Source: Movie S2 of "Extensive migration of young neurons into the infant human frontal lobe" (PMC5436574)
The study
The authors examine postmortem human brains from birth onwards, using histology, electron microscopy, MRI and slice culture, to ask whether cells carrying markers of immature neurons near the lateral ventricle and in the frontal lobe white matter are still moving after birth, and what they become.

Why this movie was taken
Fixed tissue shows only cell shape and position, so living slices were filmed. This is a sagittal cortical slice from a human brain at birth, collected soon after death and kept in culture. The area is the developing white matter of the cingulate. The slice was infected with an adenovirus carrying GFP, so infected cells appear green; GFP fills the cell and does not by itself identify cell type. Single panel, time-lapse confocal microscopy. The white asterisk marks the cell the authors follow. The movie spans 18 hours in 43 frames; no clock is printed and the frame interval is not stated (about 25 min if evenly spaced). Scale bar 50 µm. How anatomical directions map onto the frame is not stated.

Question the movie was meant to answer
What do the labelled cells, especially the marked one, do over time in shape and position?

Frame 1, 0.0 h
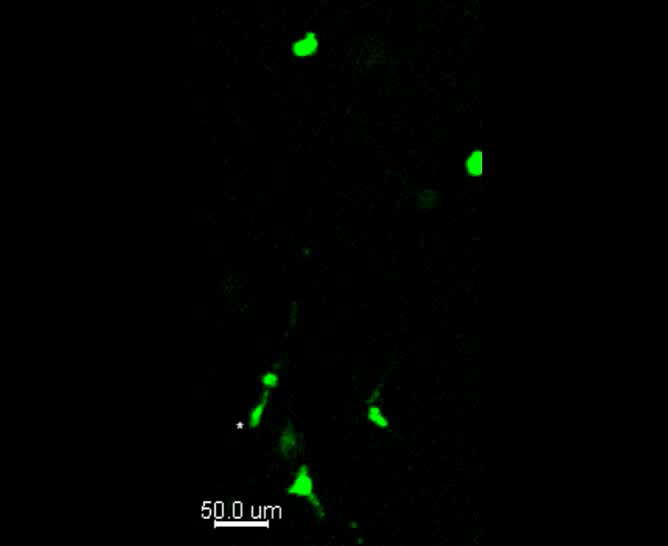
This slice keeps newborn human cingulate white matter alive: a terrain of growing axons, glia and vessels through which late-born young neurons may still be travelling to the cortex. In other mammals, migrating neurons extend a leading process that samples the path. Microtubules and dynein then draw the centrosome and nucleus into a swelling ahead of the soma, while actomyosin squeezes from behind, so the cell body advances in jumps. The experiment asks whether postnatal human cells still do this, or merely keep the look of immature neurons.

Adenoviral GFP fills only a sparse set of cells, making individual outlines readable without revealing identity. The marked cell is slender and polarised: its elongated body tapers into a process that meets a rounded, bright body roughly 35 µm away, with faint segments continuing beyond along a similar line. The rounded body could be a swelling in a leading process or a separate neighbour; movement should help decide. A second small cell nearby also carries a thin process, whereas a larger cell below has several stout branches, suggesting a different, perhaps more settled type. Two other bright cells look compact, with little visible process. Polarity here is compatible with migration, but one frame cannot show it.

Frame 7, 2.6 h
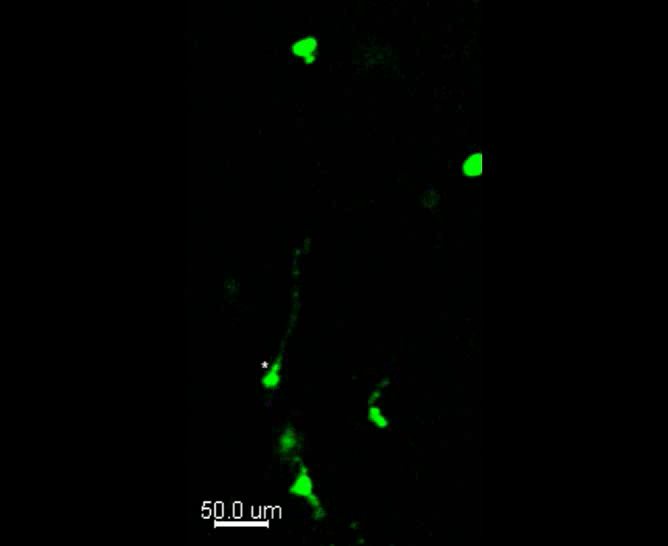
The marked cell is migrating. Its body closes the gap to the rounded body at roughly 14 µm/h until about 1.7 h, when the two touch. By 2.1 h no separate soma lies behind, and a new thickening sits just ahead of the rounded body, at the base of the process. The other cell bodies stay in place, so tissue drift cannot explain this. The rear comes up without leaving an obvious trailing process, consistent with actomyosin contraction behind the nucleus, though neither is labelled.

The rounded body barely moves or enlarges. A soma entering its own swelling should probably have filled it out, so I now favour a separate, stationary neighbour that the marked cell slips past, faster at the end; overlap still hides the handover. Ahead, a thin beaded process becomes traceable for over 100 µm. Faint points already lay along this path, so much of it may be filling or coming into focus rather than new growth.

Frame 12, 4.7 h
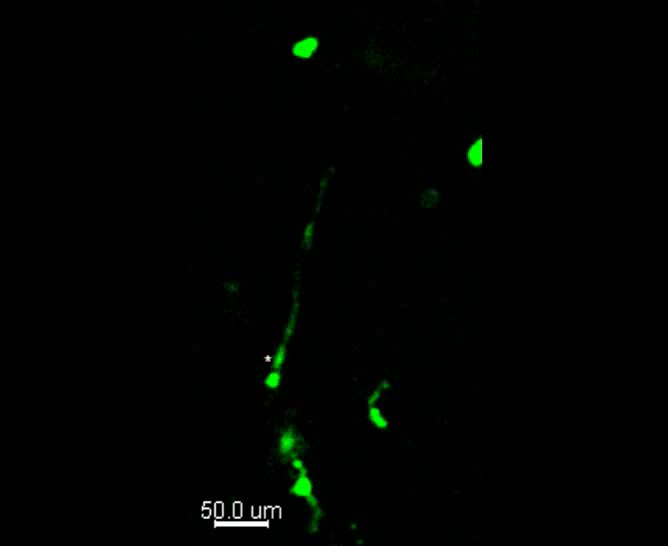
The marked cell is now extending its leading process while its soma pauses. The tip stays put until 3.0 h, jumps nearly 40 µm by 3.4 h, adds about 30 µm by 4.3 h, then stalls. An advancing tip within the same confocal view makes real outgrowth likely, though refocusing could contribute to that first jump. The swelling that marked the tip at 3.0 h stays behind as a nearly stationary varicosity, so the process lengthens beyond it, probably by microtubule extension behind an actin-rich growth cone.

The rounded body hardly moves, and the thickening at the base of the process never disappears. Together they keep an outline almost twice the area of the rounded body alone at the start, so two overlapping bodies remain the likelier reading, although their shared outline hides which is which. By 4.7 h the thickening has become a spindle just ahead of the rounded body, joined by a narrow neck. It could be the marked soma drawing out, or a pre-nuclear swelling into which the centrosome and then the nucleus would move. A soma drawing out should soon leave a second body behind it.

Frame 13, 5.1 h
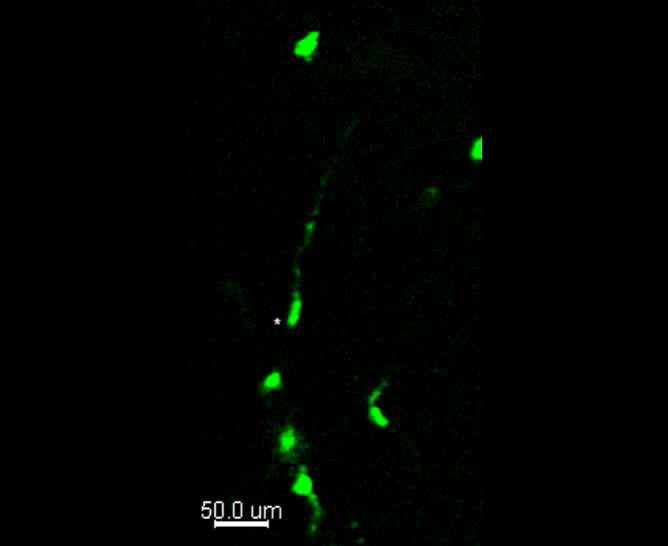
The marked neuron makes a fast somal jump. A compact, elongated body advances about 45 µm within one interval, an average near 100 µm/h if the frames are evenly spaced, against the earlier 14 µm/h, while a second body remains exactly where the rounded one lay. The spindle was therefore probably the soma emerging beside a stationary neighbour. Division is a less likely explanation, since two bodies were already distinct at the start. The body left behind now looks more than half again as large as the rounded one did at first, so I cannot exclude that the two changed places while they overlapped.

The varicosity ahead barely moves, so the soma shortens its distance to it from roughly 120 to 75 µm. The cell body is therefore advancing along an anchored process rather than the whole cell sliding forward. Dynein pulling on the nucleus and actomyosin contraction behind it would fit, though neither is labelled. The rear leaves no visible trailing process. A faint tip now reaches 50–60 µm farther, suggesting outgrowth alongside somal movement, although faint background rises at the same moment, so part of this gain could be better detection.

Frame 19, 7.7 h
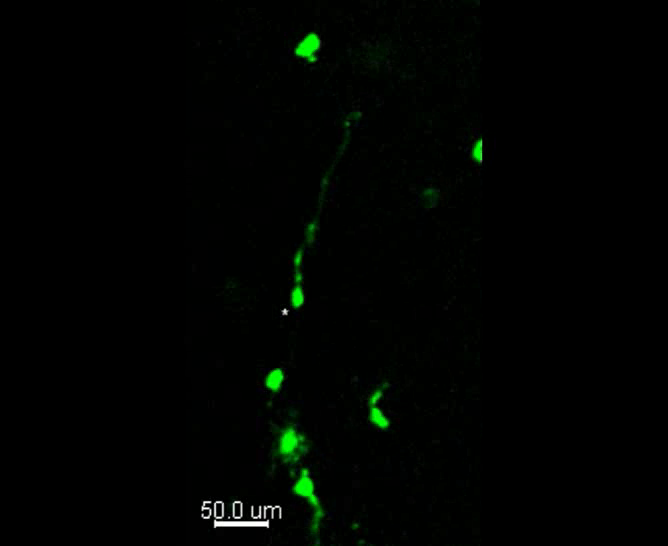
The marked neuron has finished its jump and is pausing. Over the first 50 minutes the rear advances about 15 µm while the front moves less, so the stretched soma shortens from roughly 30 to 20 µm into a teardrop. It then creeps only a few micrometres by 7.7 h. A late-contracting rear would fit actomyosin squeezing behind the nucleus, though neither is labelled.

The leading process holds its ground: the varicosity stays in place, now about 60 µm ahead, and the tip gains little after 5.6 h. By 7.3–7.7 h the tip bends into a short hook, perhaps a growth cone testing a new direction. Two beads form in the shaft between soma and varicosity. The nearer, roughly 20 µm ahead of the soma's centre, is bright from 5.6 h and keeps its place as the soma edges toward it; the farther, nearly 40 µm ahead, appears at 6.4 h and is strongest at 7.3 h. Cytoplasm may be gathering at either before another somal jump, but they could be just beads of cargo.

The cell left behind extends and withdraws a short protrusion, then elongates without travelling, supporting a separate, living neighbour.

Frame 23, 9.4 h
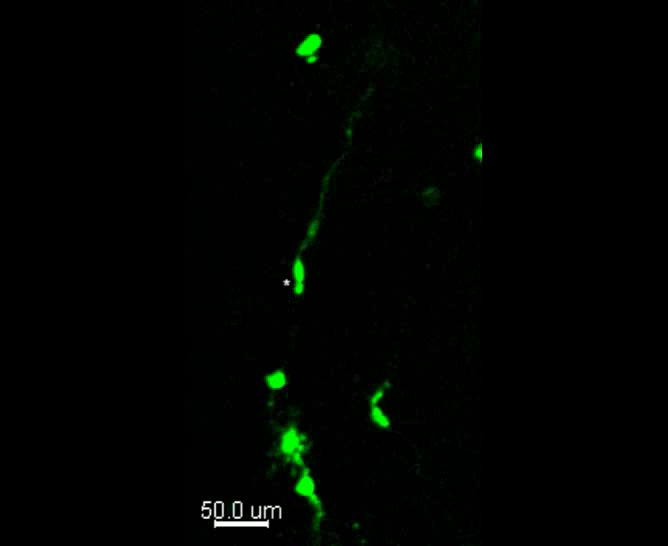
The marked neuron is making a second, slower somal step, and its sequence is visible. By 8.1 h the bead nearest the soma has filled into a compact swelling just ahead of it, joined by a narrow neck, while the farther bead has faded. The neck broadens by 9.0 h, and by 9.4 h the front lobe is larger than the rear one, with a constriction between them. Contents have evidently passed forward, probably including the nucleus, which is not labelled. The nearer bead was therefore the site that received them; material in the farther one may have flowed back into it. In mouse interneurons too, a cycle starts with a swelling extending into the leading process and ends with the cell body entering it (PMC7642122). The rear advances only about 12 µm, fastest at the end, so it again lags behind the front, as expected if pulling from ahead leads and squeezing from behind follows.

The varicosity stays anchored while the soma approaches. The leading process lengthens by roughly 25 µm, mostly between 8.1 and 9.0 h, along the direction of its earlier hook, though this tip is faint. A small bead near it drifts about 8 µm back toward the soma, perhaps retrograde cargo. The neighbour left behind changes shape without travelling.

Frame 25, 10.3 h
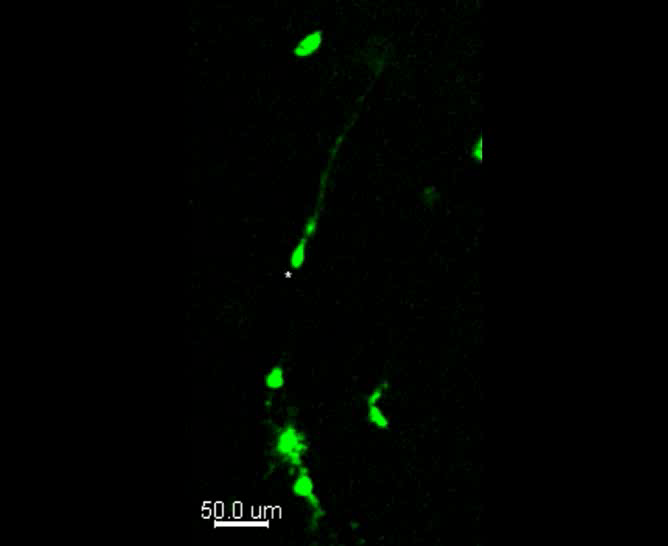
The marked neuron brings up its rear and carries straight on. By 9.9 h the rear lobe and constriction have merged into one compact body: the rear advances about 17 µm while the front gains only about 5 µm, shortening the soma from roughly 35 to 22 µm. This repeats the late rear catch-up of the first jump and again fits actomyosin contraction behind the nucleus, though neither is labelled. By 10.3 h both ends have moved about 9 µm more, and the soma tapers toward the nearly stationary varicosity, so the step is still running.

The leading process also straightens. Its kinked far segment swings sideways by about 10 µm, while the faint tip gains roughly 20 µm, mostly by 9.9 h. Tension between an advancing, adhering tip and the cell body probably pulls it taut; refocusing could exaggerate the gain. This qualifies my earlier anchored process: the varicosity holds position, but the distal shaft moves freely sideways.

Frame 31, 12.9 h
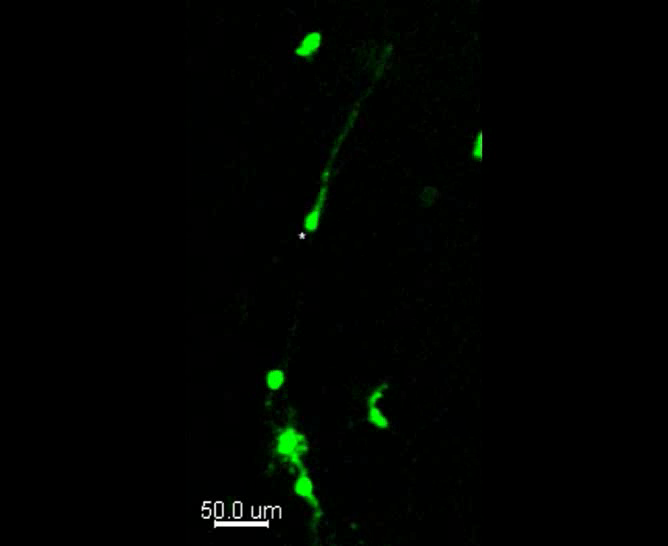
The marked neuron draws its soma into the varicosity ahead, bringing its second step to an end. The rear advances about 18 µm between 10.3 and 11.1 h while the varicosity keeps its place; at 11.1 h the two form one body, roughly 30 µm long. The soma then moves just beyond that point as its rear catches up, compacts to about 20 µm by 12.4 h, and nearly stops. The stationary swelling probably served as a landing site for the nucleus, pulled from ahead and squeezed from behind.

The leading process shortens only slightly, to somewhat under 170 µm, because its tip adds about 20 µm of its own while the soma gains on it. Outgrowth at the front thus nearly keeps pace with the cell body. Its shaft brightens, perhaps with inflowing cytoplasm or better focus, and a small bead about 35 µm ahead may become the next swelling.

The neighbour rounds up without travelling, yet a very faint thread becomes traceable from it along the marked cell's route, perhaps its own new process or a thin trailing fibre of the marked cell.

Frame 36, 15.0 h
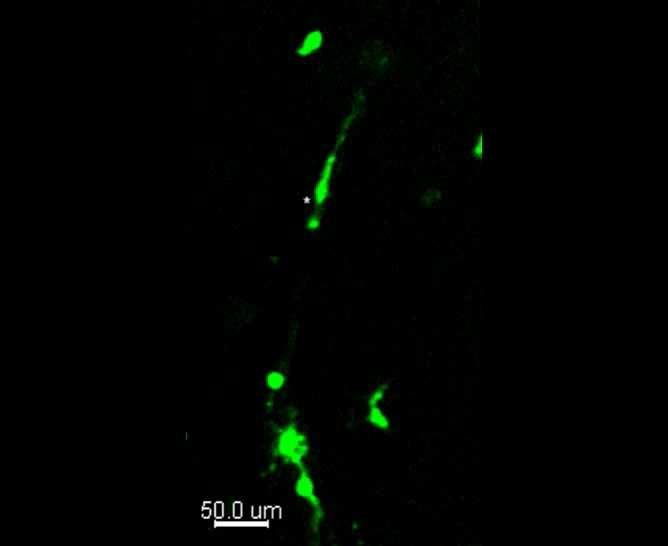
The marked neuron takes a third somal step, but its rear lags more than before. The cell body holds until 13.3 h, stretches forward by 13.7 h, and by 14.1 h its largest part sits roughly 20 µm ahead, reaching nearly 30 µm by 15.0 h. A smaller lobe stays at the old site, joined by a thin, faint neck. The nucleus has probably moved with the front part, while the rear remains adherent or has yet to contract. The unequal lobes make division less likely, and the next interval should show whether the rear catches up or is left behind.

The leading process loses visible continuity rather than simply drawing back from its tip. At 13.3–14.1 h a faint end still lies about 15 µm beyond its 12.9 h position, but the stretch behind it dims and is interrupted by 14.1 h; from 14.6 h only a faint spot remains out there. The continuous shaft then stops roughly 60 µm short of the 12.9 h tip and regains perhaps 10 µm by 15.0 h. The middle may have left focus or thinned, or the far end may have been pinched off. The shaft just ahead of the soma thickens and brightens, consistent with cytoplasm advancing. The neighbour stays put, and the faint thread beside it persists without revealing its owner.

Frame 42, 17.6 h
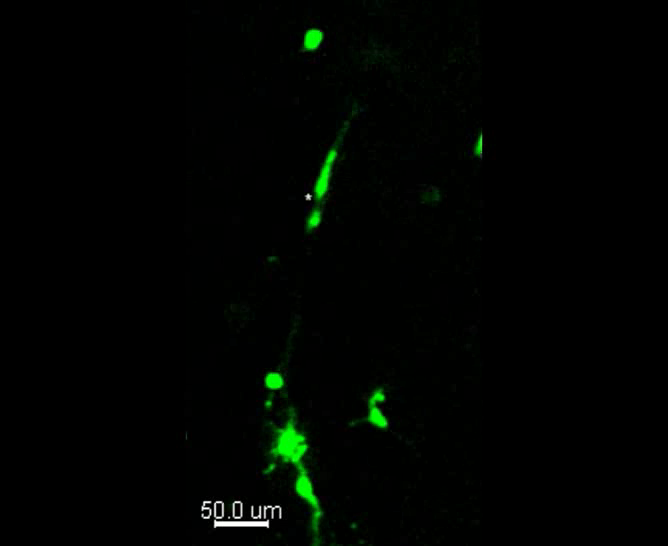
The marked neuron is pausing in a stretched state, its third step unfinished almost four hours after it began. Front and rear lobes shift only a few micrometres, no more than nearby bright cells do, and the neck still joins them; the rear lengthens slightly but neither catches up nor detaches. The earlier steps closed sooner, so rear contraction or release of adhesion is probably delayed here. Declining slice health is another possibility.

The leading process may still be probing. Its faint tip gains about 10 µm by 15.4 h, appears forked at 16.3 h, then the visible end recedes about 20 µm by 16.7 h, close to the nearer fork. The cell may be choosing between branches, as migrating interneurons do in rodents (PMC7642122). However, the farther branch lies within a few micrometres of the route the old shaft held before it faded, so it could be that shaft coming briefly back into view, and loss of focus at the dim tip could mimic withdrawal.

Elsewhere, a compact cell ahead loses its tapered tail and rounds up, while the small cell beside the route pulls its thicker process into a knob and puts out finer ones, with neither travelling. Active remodelling alone therefore does not mean migration.

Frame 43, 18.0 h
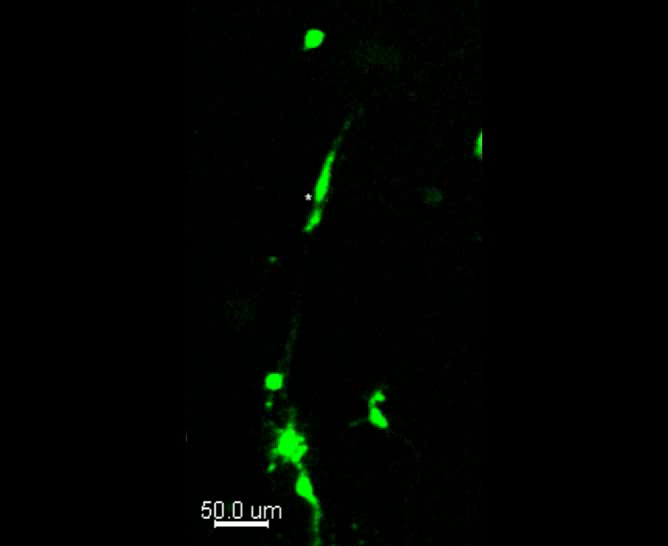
The marked neuron ends the movie with its third step still open, although its rear has begun to change. The rear lobe goes from rounded to a narrow, pointed tail, and the neck becomes shorter and better filled as the two lobes draw a few micrometres closer. The tail end itself has not advanced, so the rear is probably under tension while still adherent, perhaps starting the catch-up that closed the earlier steps. One interval cannot show that, but the persisting connection argues further against division. The leading process keeps its direction without clear growth, and the neighbours hold position.

Over 18 hours, this cell carried its soma well over 150 µm in steps of differing speed and completeness, while nearby labelled cells remodelled in place. That shows that a cell in newborn human white matter can still migrate like a young neuron. GFP does not prove its neuronal identity, and the movie does not show its destination or fate.

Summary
The marked cell migrates as young neurons do in other mammals: it extends a leading process, then draws its soma along it in discontinuous steps. Its body first approaches a rounded neighbour at about 14 µm/h until 1.7 h and is then hidden by overlap. The process extends in bouts, about 70 µm between 3.0 and 4.3 h, more by 5.1 h and about 75 µm between 7.7 and 12.0 h, while a swelling on it stays nearly fixed. By 5.1 h the soma has jumped about 45 µm in one interval. In a second, slower step a bead just ahead fills into a forward lobe (8.1–9.4 h), the rear catches up (9.9 h), and the soma merges with the fixed swelling at 11.1 h. A third step begins at 13.7 h and is unfinished at 18.0 h, with a lagging rear lobe still attached. Pulling from ahead by dynein and squeezing from behind by actomyosin would fit this order, but neither is labelled. The main cell body travels roughly 220 µm, its rear about 190 µm, while nearby labelled cells remodel in place.

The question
The movie clearly shows one cell in newborn human white matter translocating. Its soma leaves the neighbour at 5.1 h and is farther along the same route at 9.4, 15.0 and 18.0 h, while the surrounding cells serve as fixed references. The 9.4 h frame best shows the two-lobed soma, and 15.0 and 18.0 h show the unfinished third step. The handover is less certain: during overlap (about 2.1–4.7 h), I cannot exclude that the rounded cell left and the marked one stayed, and the body left behind looks larger than the rounded one did at first. Either way, a cell migrated. The movie answers only partly for the population, since no other fully visible labelled cell travels comparably; one cell cut by the field edge slips about 15 µm, too incompletely seen to judge. Neuronal identity, destination and fate remain unanswered.

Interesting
1. The fixed swelling, the docked soma and the lagging rear lobe successively occupy almost the same site (5.1–18.0 h). A local adhesion, perhaps to a vessel or fibre, might anchor the cell there. The coincidence is clear, the cause a guess. Test: label vessels, matrix and adhesion proteins, then block integrins.

2. The leading process keeps a nearly constant length of roughly 165–180 µm from 5.1 to 13.3 h, its tip advancing about as far as the soma. Its far stretch then breaks up and fades between 13.7 and 14.6 h, leaving about 50 µm visible at 18.0 h, over the same hours in which the third step stalls. Loss of the far process could deprive the cell of forward traction, or it may only have left focus. The long constancy is fairly clear, the loss uncertain because the end is dim. Test: deeper z-stacks, a membrane label and growth-cone labelling.

3. A dim cell beside the start of the route brightens severalfold and shows bushy fine processes by 9.4 h, which persist to 18.0 h. It could be an astrocyte or glial precursor, or a cell reacting to culture or virus. The change is clear, but rising GFP may simply reveal existing processes. Test: stain the filmed slice for GFAP, OLIG2 and IBA1, adding DCX for the marked cell.

